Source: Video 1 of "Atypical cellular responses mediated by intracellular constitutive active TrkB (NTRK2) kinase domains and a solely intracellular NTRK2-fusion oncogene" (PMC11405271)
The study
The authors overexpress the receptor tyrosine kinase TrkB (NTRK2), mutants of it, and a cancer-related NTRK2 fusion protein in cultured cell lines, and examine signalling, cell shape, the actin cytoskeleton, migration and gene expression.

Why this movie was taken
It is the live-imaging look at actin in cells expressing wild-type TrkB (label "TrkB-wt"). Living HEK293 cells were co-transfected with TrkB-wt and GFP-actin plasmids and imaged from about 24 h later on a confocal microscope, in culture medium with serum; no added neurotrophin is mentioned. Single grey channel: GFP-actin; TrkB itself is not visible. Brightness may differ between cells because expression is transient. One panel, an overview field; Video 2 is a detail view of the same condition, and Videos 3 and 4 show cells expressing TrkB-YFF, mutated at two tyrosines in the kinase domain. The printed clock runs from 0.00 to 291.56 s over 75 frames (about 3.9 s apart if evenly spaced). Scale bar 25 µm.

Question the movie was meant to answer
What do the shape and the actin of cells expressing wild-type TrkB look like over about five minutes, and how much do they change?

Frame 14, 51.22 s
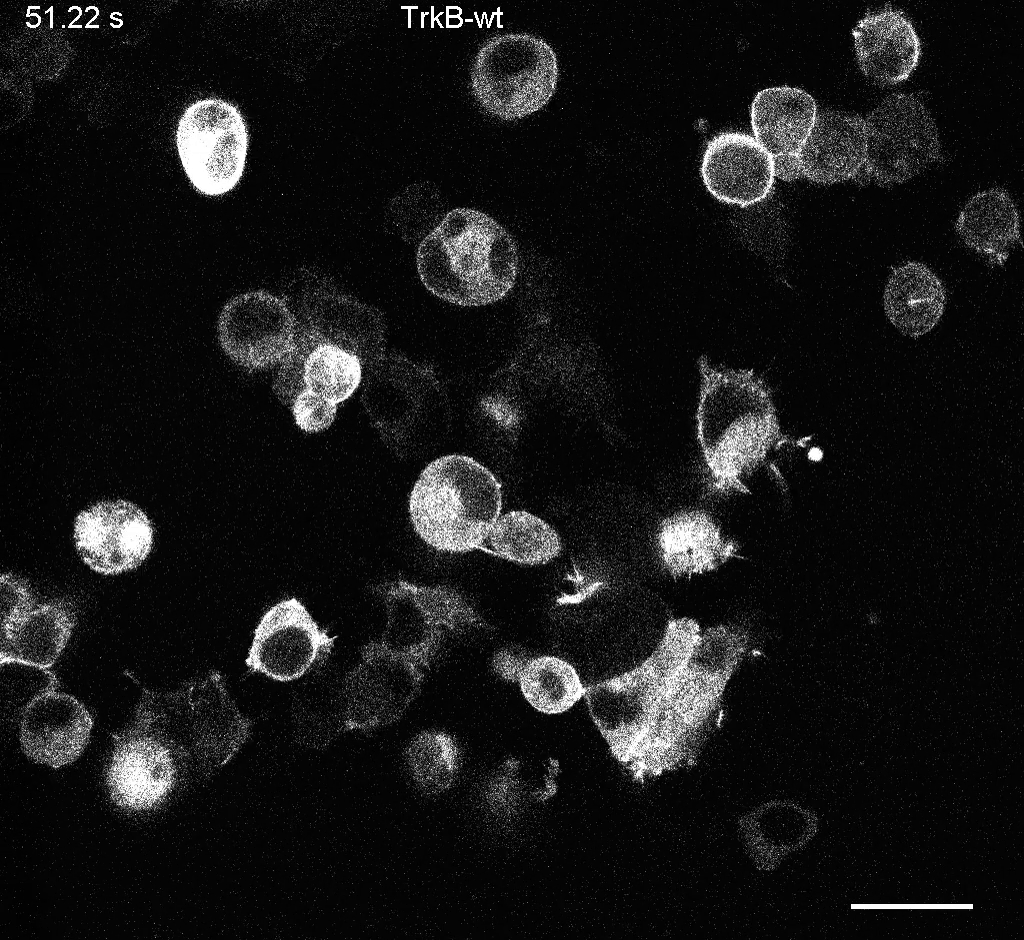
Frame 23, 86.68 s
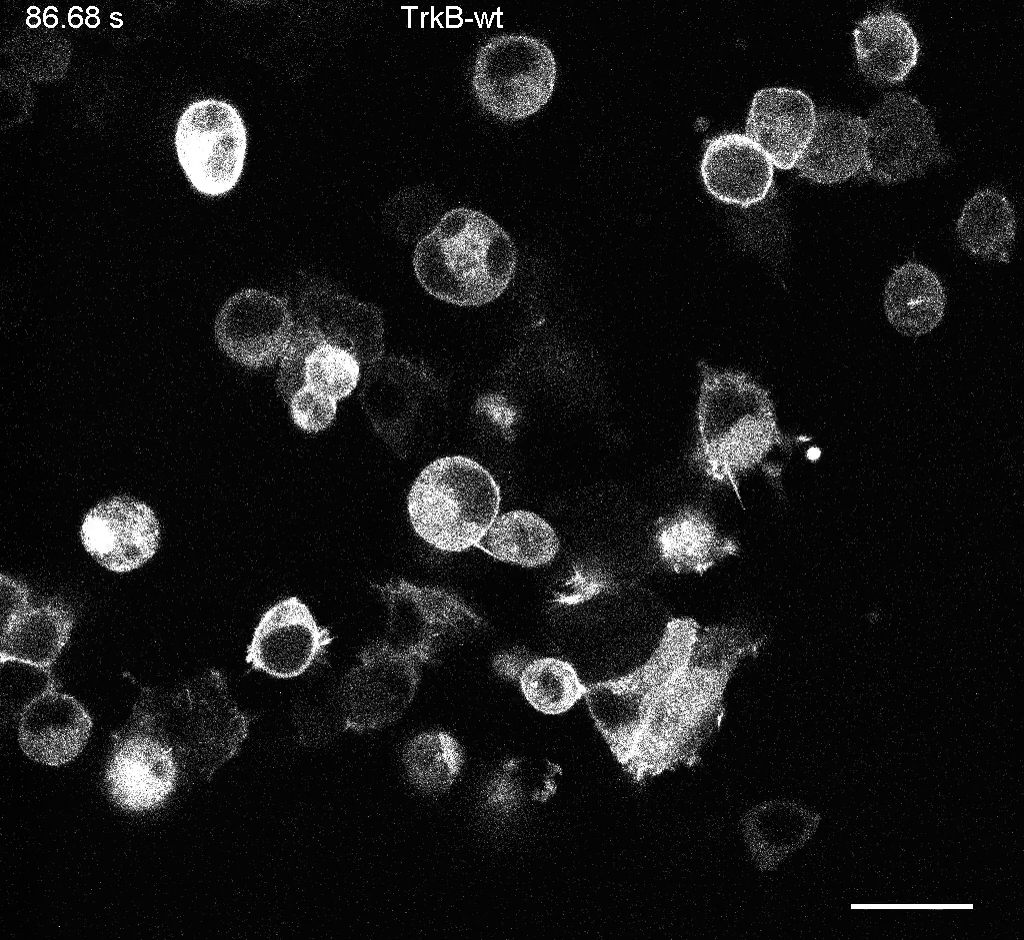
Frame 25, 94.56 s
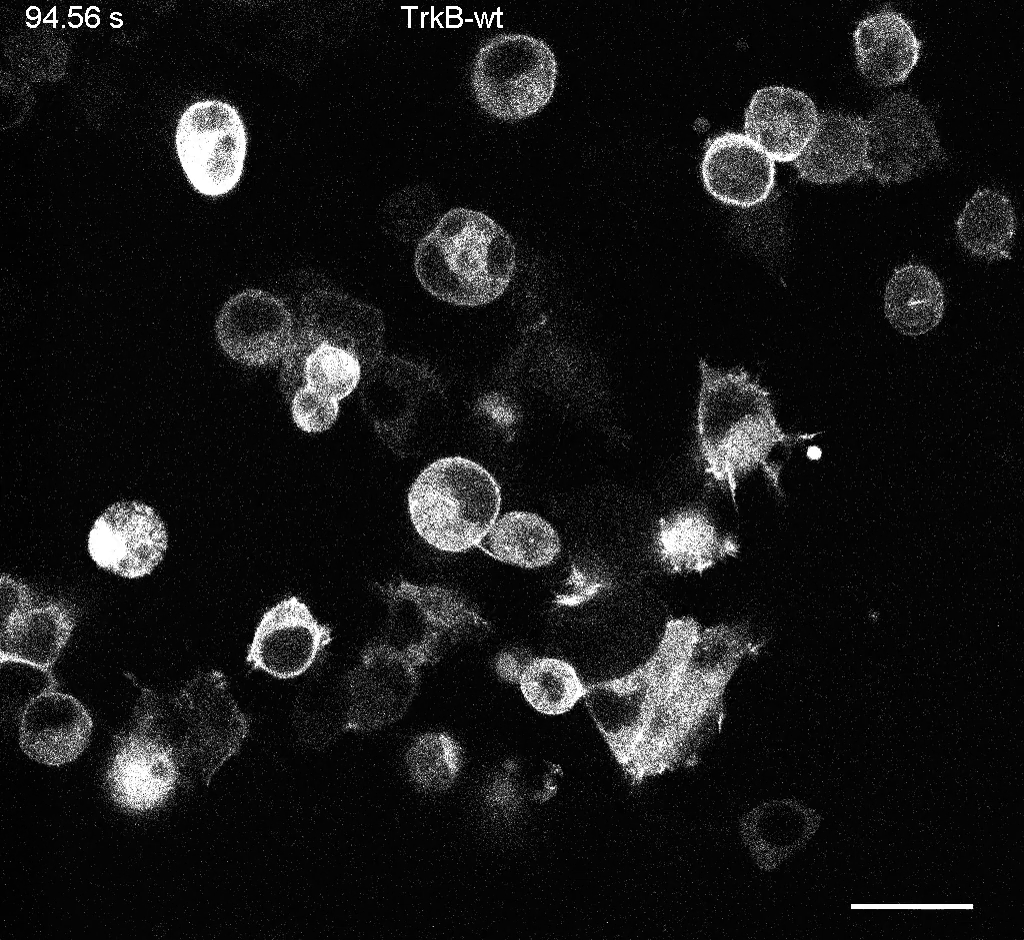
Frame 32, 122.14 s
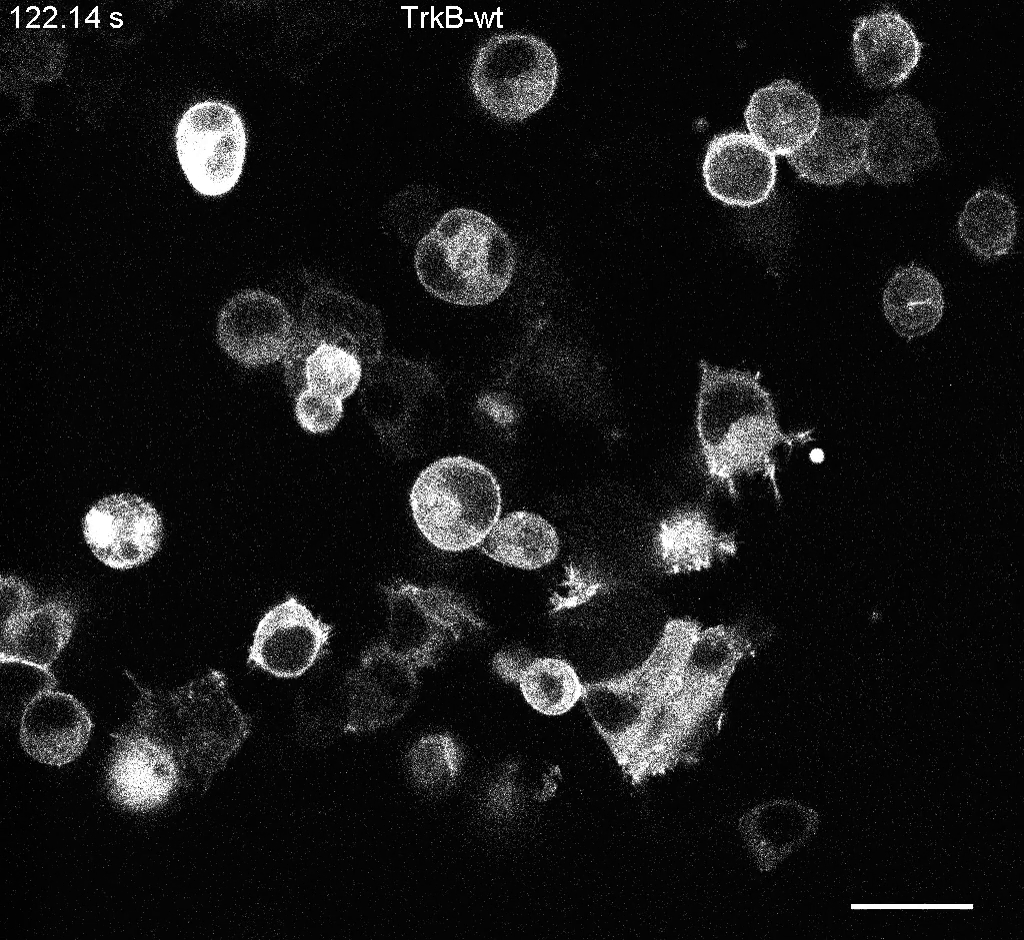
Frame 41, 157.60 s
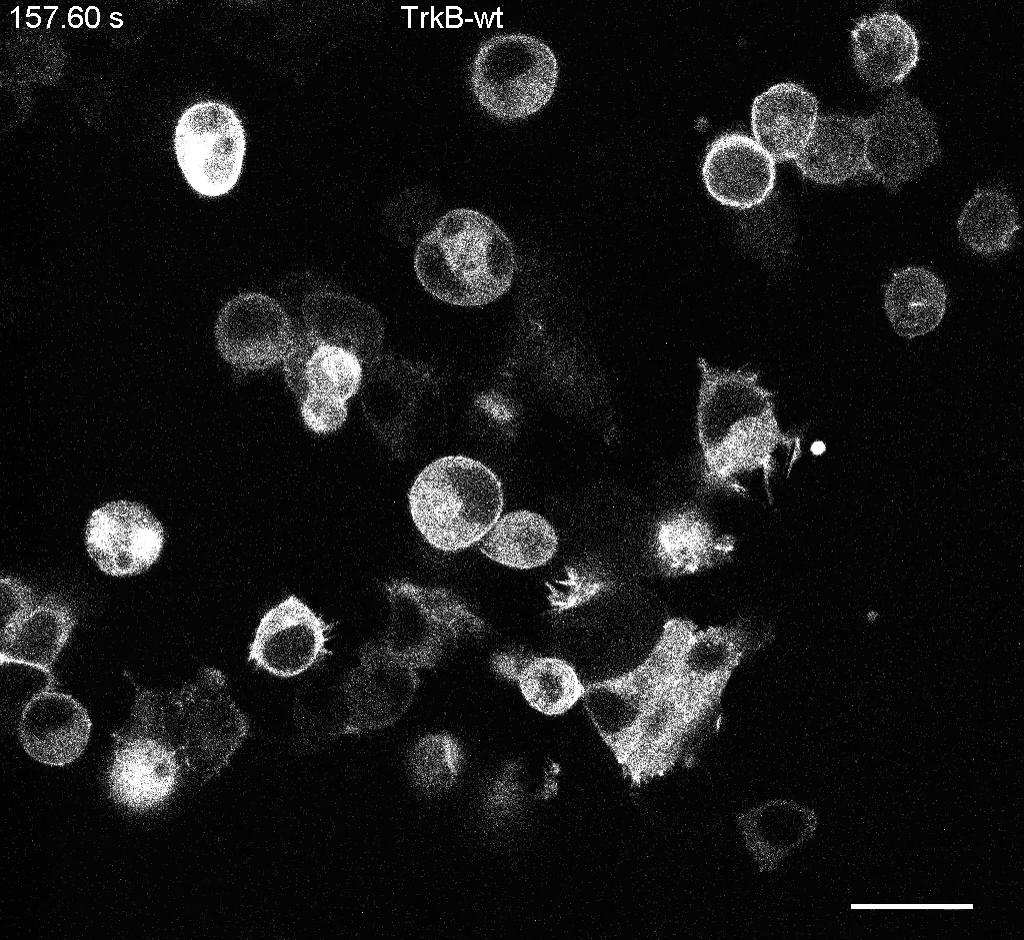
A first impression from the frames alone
Cortex gives way alternately at opposite poles of one rounded cell. Seen: a lobe about 5 µm across forms twice at the same end, starting about 126 s apart. After each retraction, the opposite pole rises as a cap. During the second lobe that pole flattens under a strong actin band, while the rim-bright neighbour keeps its sectioned size. Established: pressure can push membrane off a weakened cortex, and a rebuilt contractile cortex can draw it back; cortical oscillations are known in other rounded cells. Inference: contraction may alternate between poles, so this is a relaxation oscillator rather than random blebbing. It rests on two cycles in one cell.

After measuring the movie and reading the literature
One rounded cell bulges twice at one spot
In one rounded cell made with extra TrkB, a bulge formed twice at the same spot about two minutes apart while the opposite side sank and rose again, but two cycles are too few to show a rhythm, and the authors already use this cell as their example of blebbing.

Two tests the claim needs are missing or went against it. The coupling between the lobe and the opposite pole does not beat chance: their best correlation is 0.77, and 48% of phase-randomised records do as well. There is no third complete cycle and no second cell. Myosin, pressure, volume and an empty-vector control cannot be examined here.

What is seen is solid, in one cell. A rounded cell about 15 µm across pushes a lobe about 4 µm into the gap between two neighbours, takes it back, and does so again at the same place 126 s later (2 of 2 lobes). Each is a textbook bleb: the old actin cortex stays across the neck, the lobe gains a rim and retracts, and a bright band then sits at that pole. The opposite pole sinks with both lobes and rises 1.8 µm after both. The strong actin band on the flattened top is seen in one of the two. The rim-bright neighbour and two other rounded cells are steadier, and drift, repeated frames and bleaching do not explain it. Some other cells move as much, but by slow single shifts or with noisy edges.

Why it happens is untested. If contraction of the top drove the lobe, the top should move first. It clearly does in one cycle only; over the whole record the lobe leads by about 8 s. The flanks move as well, the left edge at about 95 s against 134 s for the top. Cycle 1 narrows the flanks; cycle 2 flattens the top and widens the cell. Part of the first cap is whole-cell shift, and the traced section shrinks in lobe 1 but not in lobe 2. Some troughs pass from flank to top, as a travelling contraction would, but the lags are not orderly round the free edge. Repeated blebbing at one weak place is enough to account for this record.

The source paper already shows this cell. Fig. 2A has arrows on the lobe and, at two times, on the opposite pole, and calls it typical blebbing. Video 2 is a crop of the same recording. The YFF stills offer no sharp rounded cell, so nothing can be said about TrkB.

Nearest outside work I opened is on contraction waves of 80-150 s in mouse blastomeres and myosin-dependent, minute-scale contractions in suspended fibroblasts. Two cited papers that look closer by title were not read. Only the measured timing is added, for one cell.

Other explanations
Probabilities of the first three split the same question, how the two cycles are linked.

1. Repeated blebs at a fixed weak site with passive recoil elsewhere, no oscillator (about 50%). For: same site 2 of 2, surrogate test not significant, lobe leads top by about 8 s in the best lag, the two cycles differ in shape. Against: the top gathers its own strong band in lobe 2.

2. A contraction travelling round the cortex (about 20%). For: troughs pass 59 s (left), 71 (top), 98 (60°), then 158, 209, 221 s. Against: cross-correlation lag is orderly only at 140-180° (0-12 s), is negative at 80-130° (-71 to -87 s) and about +45 s with r about 0.6 at 60-70°; second left peak-to-top peak delay is 67 s against 28 s for the first.

3. Two poles alternating as a relaxation oscillator, the first reader's idea (about 20%). For: 2 of 2 cycles in antiphase by eye; possible third onset at about 120 s. Against: p=0.48, flanks take part, unlike cycles.

4. Neighbour pushing or focus change (about 10%). Against: rim-bright cell steady, drift small, old cortex line visible. The dim right neighbour was not tracked and focus was not measured separately.

TrkB dependence: cannot tell; no empty-vector movie and no in-focus rounded YFF cell.

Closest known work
Nearest opened: PMC11405271 (source; passages opened): same cell, same lobes, opposite pole already marked by arrows. Left as new: only the measured timing (126 s, opposite-pole rise after 2 of 2 lobes).

PMC8982894 (passages opened): periodic cortical contraction waves round mouse blastomeres, period 150 to 80 s; cites such waves in cell culture. Same time scale; other cell type, no blebs in the passages read.

PMC4275901 (passages opened): suspended rounded 3T3 fibroblasts, slow irregular, possibly oscillatory, contractions prevented by blebbistatin; cites Salbreux 2007 on non-adhering fibroblasts (not opened). Differs: no bleb sequence.

PMC4632591 (passages opened): model in which retraction repressurises the cell, so blebbing is cyclic. Differs: theory, no opposite pole in the passages read.

PMC3443220 (passages opened): HEK293 blebbing after NK1R activation, inhibited by a ROCK inhibitor. Differs: other receptor, no pole timing in the passages read.

Not read: Kapustina 2013 (PMC3542801, not in the open collection) and Driscoll 2015 (PMC4529805, known by title from a check, not opened). By title, on fast shape change and periodically protruding cells, they may already cover this; a lead only.

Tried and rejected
The phase-randomised test of lobe-top coupling came out against the claim (p=0.48), and the best lag puts the lobe about 8 s ahead of the top. A smooth rotating wave fails over most of the free arc. Search for a second case: the bright cell (115,540) moves and turns irregularly without a visible bleb, the ring cell (458,505) makes one late shift, the lower pair cell changes shape slowly once; none counted. First control edges failed from wrong centres and were redone; in the redo some edges touching neighbours still jumped and were not used. The third onset rests on one frame and is not counted. A search for TrkB-driven blebbing found no independent TrkB paper. PMC3542801 could not be opened.

